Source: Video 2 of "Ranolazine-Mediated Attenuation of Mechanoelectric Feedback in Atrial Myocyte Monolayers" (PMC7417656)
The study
The authors grow confluent HL-1 cells (mouse atrial myocyte line), which become spontaneously active in a fibrillatory manner, in flexible 2 cm × 2 cm silicone wells. They stretch the wells by 10% along the horizontal axis for 10 min and use optical mapping to compare activation patterns with and without ranolazine, a drug that inhibits late sodium current.

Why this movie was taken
It shows representative recordings under ranolazine (50 µM); a companion movie shows drug-free control. There are four unlabelled panels. Top (green): normalised calcium transients from the dye rhod-2, brighter when calcium is higher; the green is a display colour. Bottom (multicolour): phase maps of the same recordings, colour giving each point's position in its activation cycle; no colour key is shown. Left is taken to be basal (unstretched) and right stretched, following the matching figure. Each field is about 2 cm × 2 cm. Recording was at 100 frames/s; no clock is printed, and the movie's real time per frame is not stated.

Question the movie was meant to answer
In ranolazine-treated monolayers, what do the activation patterns look like at baseline and during stretch, and do they differ?

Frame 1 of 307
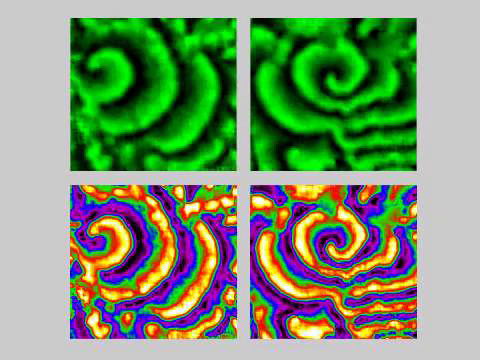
This is a confluent sheet of HL-1 atrial myocytes acting as one excitable medium. In such cells, sodium current drives the upstroke, gap junctions pass excitation to neighbours, and L-type calcium entry triggers release from the sarcoplasmic reticulum; rhod-2 reports the resulting transient. Each cell is then briefly refractory, so a wave with a free end can curl around recovering tissue and re-excite it indefinitely. The experiment asks whether 10% stretch, which can alter ion channels and calcium handling, changes this re-entry while ranolazine limits late sodium current.

Both sheets already appear to be in re-entry. In the basal sheet, one spiral tip curls near the left side and broad calcium waves fan across the monolayer. Their sharp outer edges and fading inner sides fit fast calcium rise and slower decay in waves travelling outward. The stretched sheet also holds a spiral, more centrally placed and more tightly wound, and the phase map shows all phases converging at each core. Below the stretched core, toward one side, waves stack closely; if all follow the same rotor, conduction is probably slower there. Smaller patches at the margins suggest broken or locally delayed activation. One frame cannot give rotation rate or show that stretch caused these differences.

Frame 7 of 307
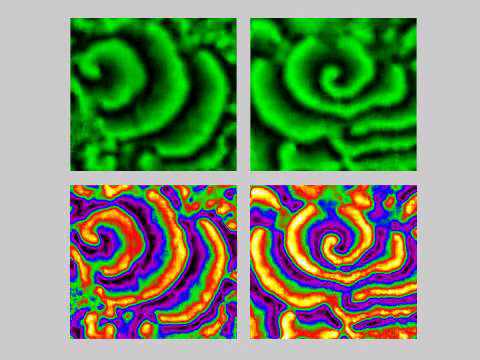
Re-entry continues in both sheets, as each rotor's tip excites cells that have just recovered and its arm activates the surrounding myocytes through cell-to-cell coupling. The basal tip swings anticlockwise and the stretched tip clockwise. Stretch need not explain this, since handedness usually depends on where a wave first broke.

In the basal sheet, fronts to the right of the core move outward by 1 to 1.5 mm, roughly a quarter of their 5 mm spacing. If each movie frame is one recorded frame, that implies a cycle near 0.25 s and conduction of about 2 cm/s, the value reported for the original HL-1 line (cited in PMC3938655). Fronts beside the stretched core advance less, but six frames cannot establish a rate difference.

The crowded waves below the stretched core also shift only slightly downward, which supports the earlier suggestion of locally slow conduction. Above this core, the arm stays interrupted, probably by poor coupling or incomplete recovery, although weak dye signal could look similar. Marginal patches change without a shared direction in both sheets.

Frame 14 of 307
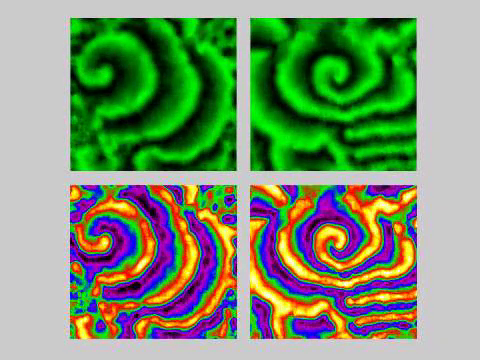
Each rotor keeps its handedness and completes about another quarter turn, so re-entry persists in both sheets under ranolazine. In the basal sheet, fronts beside the core again advance about 1.5 mm, roughly a quarter of their spacing. Fronts beside the stretched core cover less distance, about 1 mm, but also roughly a quarter of their shorter spacing. The two rotors therefore probably turn at similar rates, with slower conduction and a shorter wavelength in the stretched sheet. The smaller advance noted earlier does not imply slower rotation.

The crowded waves below the stretched core move down by 0.6 to 0.8 mm, also about a quarter of their narrow 3 mm spacing. They therefore keep step with the rotor, as expected if it drives them through slowly conducting cells, perhaps because they are poorly coupled.

Lower in both sheets, an arm fuses with neighbouring activity. Meeting fronts normally stop because refractory cells lie behind each, although late activation of intervening cells could also join them. Stretch itself remains unproven as the cause of these differences.

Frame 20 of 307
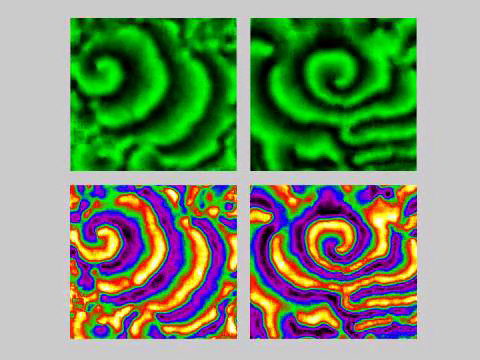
Both rotors stay organised under ranolazine, each completing roughly another quarter turn in its original direction, so neither sheet has escaped re-entry. Their cores hardly move as the arms sweep round, so the tips probably keep re-exciting almost the same ring of recovered myocytes. Whether poorly excitable cells anchor them is not visible. Basal fronts advance about 1.2 mm, and the outermost is largely lost at the sheet's edge, where no unexcited cells remain.

In the stretched sheet, the rotor's lower arm joins the end of the nearest crowded wave in a hairpin. This supports a boundary between faster and slower conducting cells: the arm outside probably catches up with an earlier wave still crossing the slow patch. Residual calcium bridging two separate fronts could look similar.

Above the stretched core the arm remains broken, while toward its upper right a broad patch of cells activates nearly together. Neither pattern identifies stretch as the cause.

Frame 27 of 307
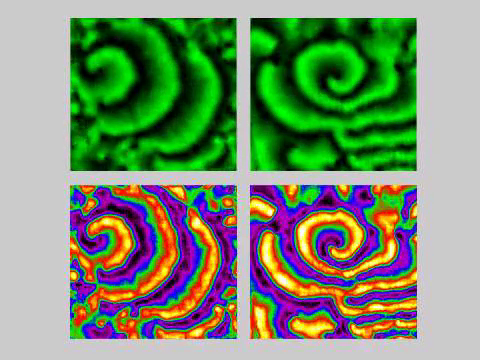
Re-entry stays stable in both sheets under ranolazine. With this interval's further quarter turn, the basal rotor has now made one full rotation and the stretched rotor slightly less, each around a nearly fixed core. If each movie frame is one recorded frame, the cycle is a little over 0.25 s. Basal fronts advance about 1.5 mm and stretched fronts 1 to 1.3 mm, each about a quarter of its own spacing, again suggesting similar rates but slower conduction in the stretched sheet.

The stretched rotor's inner arm leaves the core unbroken and spreads upward toward the region where the previous arm is fragmentary. The break therefore probably reflects the cells there rather than an unstable tip. To the upper right, the cells that had activated together now lose calcium together, as expected from reuptake and extrusion. Below the core, the closely stacked waves creep down and the forked junction persists, supporting a fixed region of slow conduction. Whether stretch created it remains unknown.

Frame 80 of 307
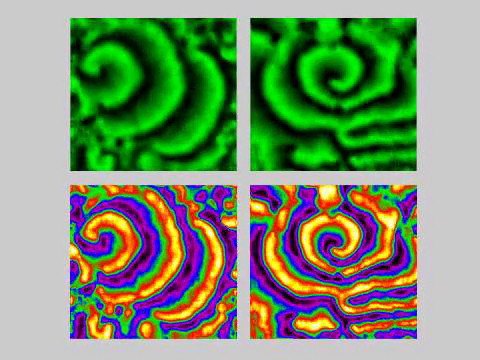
Re-entry remains stable in both sheets under ranolazine, and each rotor makes about two more turns around almost the same core. The basal waves end slightly further through their cycle than at the start and the stretched waves slightly less far. Basal cells are therefore re-excited a little more often, roughly every 25 frames against 27 to 28, or 0.25 and 0.28 s if each movie frame is one recorded frame. That qualifies my earlier "similar rates", but the difference is small.

The clearest change is above the stretched core. Cells at the upper margin, quiet at frame 27, now fire twice, near frames 38 and 70. The gap of about 32 frames is longer than the rotor's cycle, so they fall further behind the arm on the second beat. At frame 80 they are still active as the next arm comes up beneath them, and probably still partly refractory. Because the core stays regular, the delay lies in those cells' recovery or coupling.

The crowded, forked waves below persist, supporting a fixed slow region. The basal sheet's overall pattern is otherwise unchanged.

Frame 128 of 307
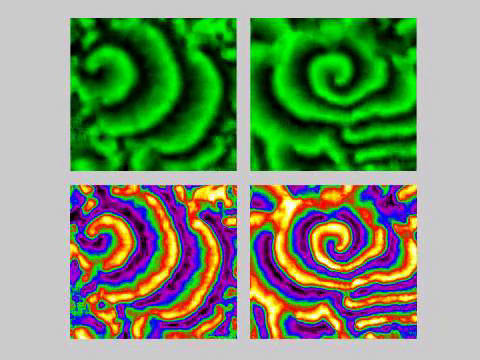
Re-entry remains stable in both ranolazine-treated sheets. The basal rotor completes just under two turns and the stretched rotor about 1.7, each around nearly the same core. That supports the cycle estimates of about 25 and 27 to 28 frames, so basal cells are still re-excited slightly more often.

Organisation loosens mainly at the margins. In the basal sheet's upper right corner, cells activate as a broad patch near frame 121, for the first time since the movie began, so most of the rotor's waves fail to enter them. Above the stretched core, the upper-margin cells skip one wave, and the arm breaks below them near frame 84. The next wave crosses and they fire again near frame 121, about 51 frames after their last beat. That is intermittent block with recovery.

Below and left of the stretched core, the arm's lower front runs down toward the margin while the cells behind it recover, leaving an isolated active patch. The patch's left end then hooks upward and meets the following arm, where the two fronts fuse. It is therefore the late end of one wave, still travelling when the next arrives. The slow, stacked waves persist.

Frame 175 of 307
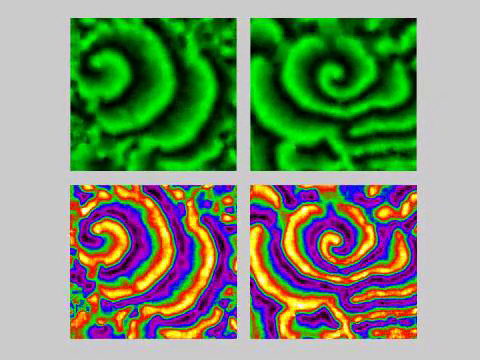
Re-entry remains stable in both ranolazine-treated sheets. The basal rotor completes about 1.9 turns and the stretched one about 1.7, each around nearly the same core, so their cycles stay near 25 and 27 to 28 frames. Basal cells are still re-excited slightly more often, with no sign that the gap is changing.

The margins vary while the rotors do not. The broad patch in the basal upper right corner does not return on the next turn; cells there activate in small scattered islands, so they follow few of the waves. Above the stretched core, the upper-margin cells fire near frame 151, and the next arm ends at an inactive gap, near frame 166. The failed wave again follows two that crossed, three turns after the failure near frame 84, which suggests a repeating cycle of block and recovery.

Below and left of that core, the patch recurs on every turn. By frame 175, the next arm encloses its recovering centre, joined at one side by the patch's hooked end. The repeat keeps the rotor's own period, so it is probably rotor-driven, although a wave pivoting locally at the same rate is possible. The slow stacked waves persist.

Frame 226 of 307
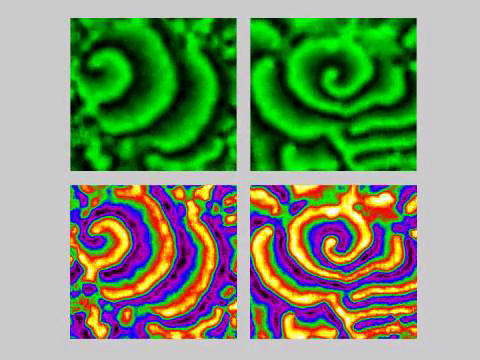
Re-entry remains stable in both ranolazine-treated sheets. The basal rotor completes almost exactly two turns and the stretched rotor about 1.9, each around nearly the same core. This keeps the cycles near 25 and 27 to 28 frames, so the basal cells' slight lead persists but is small.

The main change is above the stretched core, where myocytes carry the arm across its former gap on both turns, strongly near frame 197 and more weakly near 224. Two crossings after one failure repeat the earlier sequence, so these cells recover and block in turn rather than permanently. A broad patch to the upper right also fires, near frames 180 and 217. Its beat is about 36 frames long, so it drifts against the rotor and looks active at this point in the turn but not one turn earlier.

Below and left of that core, the patch looks almost the same as it did one turn before, with its centre recovering and its left end hooked upward. It keeps the rotor's rhythm, so its conduction delay is constant. The slow, stacked waves persist, and the basal upper right corner still activates only in islands.

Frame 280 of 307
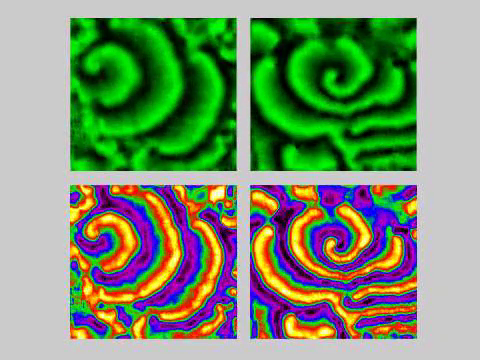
Re-entry remains stable in both ranolazine-treated sheets. The stretched rotor completes almost exactly two turns and the basal rotor about 2.1, each around nearly the same core, so cycles stay near 27.5 and 25 frames and basal cells keep their small lead.

Above the stretched core, the arm again stops at a gap. After the upper-margin cells directly above it fire near frame 234, the waves reaching the gap near frames 248 and 274 both fail to cross. That is two failures in a row, where earlier there was only one, so the block deepened here. The upper right behaves differently: its cells fire near frame 257, about 36 to 40 frames after their last beat, and are recovering by frame 280. They probably follow a slower rhythm that slips against the rotor, rather than simply failing on this turn.

Below and left of the core, the patch returns at the same point two turns later, so it still keeps the rotor's period. The slow stacked waves persist. In the basal upper right corner, a broad patch fires near frame 271, about six turns after it last did, so cells there still follow very few waves.

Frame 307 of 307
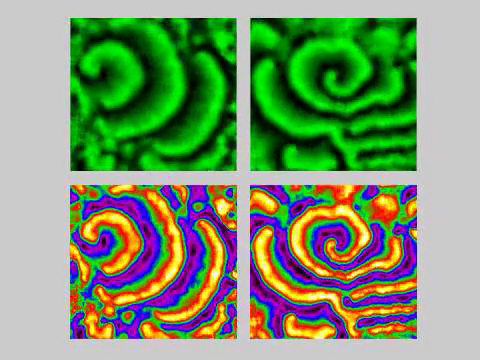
The movie ends with both ranolazine-treated sheets still in stable re-entry, after about 12 basal and 11 stretched turns around nearly fixed cores. Over this interval the stretched rotor completes one turn and the basal rotor slightly more, keeping their cycles near 27.5 and 25 frames.

Above the stretched core, myocytes carry the arm strongly across its former gap, near frame 299, after two waves had failed. The rest gained from the missed waves probably let them recover. Cells at the upper margin and upper right also fire, near frames 288 to 294. By contrast, the slow stacked waves and the patch below and left of the core return almost exactly in place, as on every turn, which fits one-to-one driving by the rotor. In the basal upper right corner, cells at the side margin activate near frame 304, beside others still holding calcium from their frame 271 beat.

Stretch therefore coincides with shorter, locally distorted waves but no breakup of the main rotor. The drug-free companion recording shows several small rotors in its stretched sheet, so the organisation seen here fits a protective effect of ranolazine, though one recording per condition cannot prove it.

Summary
Each HL-1 sheet sustains a rotor: its tip re-excites recovered myocytes, while cell-to-cell coupling spreads the arm and rhod-2 reports each calcium transient. Both rotors ran from frame 1 to 307, about 3.1 s if each movie frame is one recorded frame. The basal rotor turned anticlockwise about 12 times, once every 25.1 frames (0.25 s). The stretched one turned clockwise about 11 times, once every 27.5 frames (0.28 s). Neither rate drifted.

Both cores hardly moved. Wave spacing was about 5 mm in the basal sheet and 3.7 to 4.6 mm beside the stretched core, implying about 2 and 1.4 to 1.7 cm/s; the original HL-1 line is reported to conduct at 2 cm/s (cited in PMC3938655). Below the stretched core, closely stacked waves followed the rotor one-to-one at about 1 cm/s. Above it, the arm crossed a gap on some turns and not others (gap at 280, crossed at 226 and 307). Cells that did not keep the rotor's rate lay mostly at the margins, over about 21% of the basal sheet and 12% of the stretched one.

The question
Under ranolazine, each sheet holds one dominant, organised rotor at baseline and during stretch, and neither breaks up (frames 1, 80, 226 and 307). The patterns do differ: the stretched waves are shorter and slower, turn in the opposite direction at a cycle about 10% longer, and are distorted by stacked waves and by intermittent block above the core (frames 20, 80, 280 and 307). Yet at least as much of the stretched sheet follows its rotor as of the basal one, so it is not less organised overall.

The drug-free companion movie looks different. Its basal sheet also has one main rotor, once every 22.5 frames, but its stretched sheet holds at least two small rotors among domains firing at different rates, and only about 28% of it shares the commonest rate. The recordings therefore fit ranolazine preserving one organised rotor during stretch. One recording per condition cannot prove that stretch or the drug caused the differences. Left as basal and right as stretched is also assumed.

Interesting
First, cells at the stretched sheet's upper left answer two of every three rotor waves (near frames 33, 65, 116, 148, 199, 231 and 282). Their delay behind the rotor grows by about 4 frames before each missed wave, the pattern of 3:2 Wenckebach block. The gap above the core follows the same cycle until two waves fail in a row, near frames 248 and 274. The upper right instead fires about every 36 frames, a slower rhythm. The block ratio is fairly certain; whether long refractoriness, poor coupling or failed calcium release causes it is not. Pacing at several rates, with a voltage dye alongside rhod-2, would test it.

Second, the stacked waves stay in place, marking a fixed patch that conducts at about half the basal speed. Poor coupling is plausible but unproven. Mapping the patch before and after stretch, then staining it for connexin 43 and cell density, would test it.

Third, the rotors differ in handedness and core position. If this is one sheet, the original rotor was probably replaced; I am unsure, because sheet identity is not stated. Continuous recording through stretch onset would show whether it was, and whether tissue defects anchor the cores.

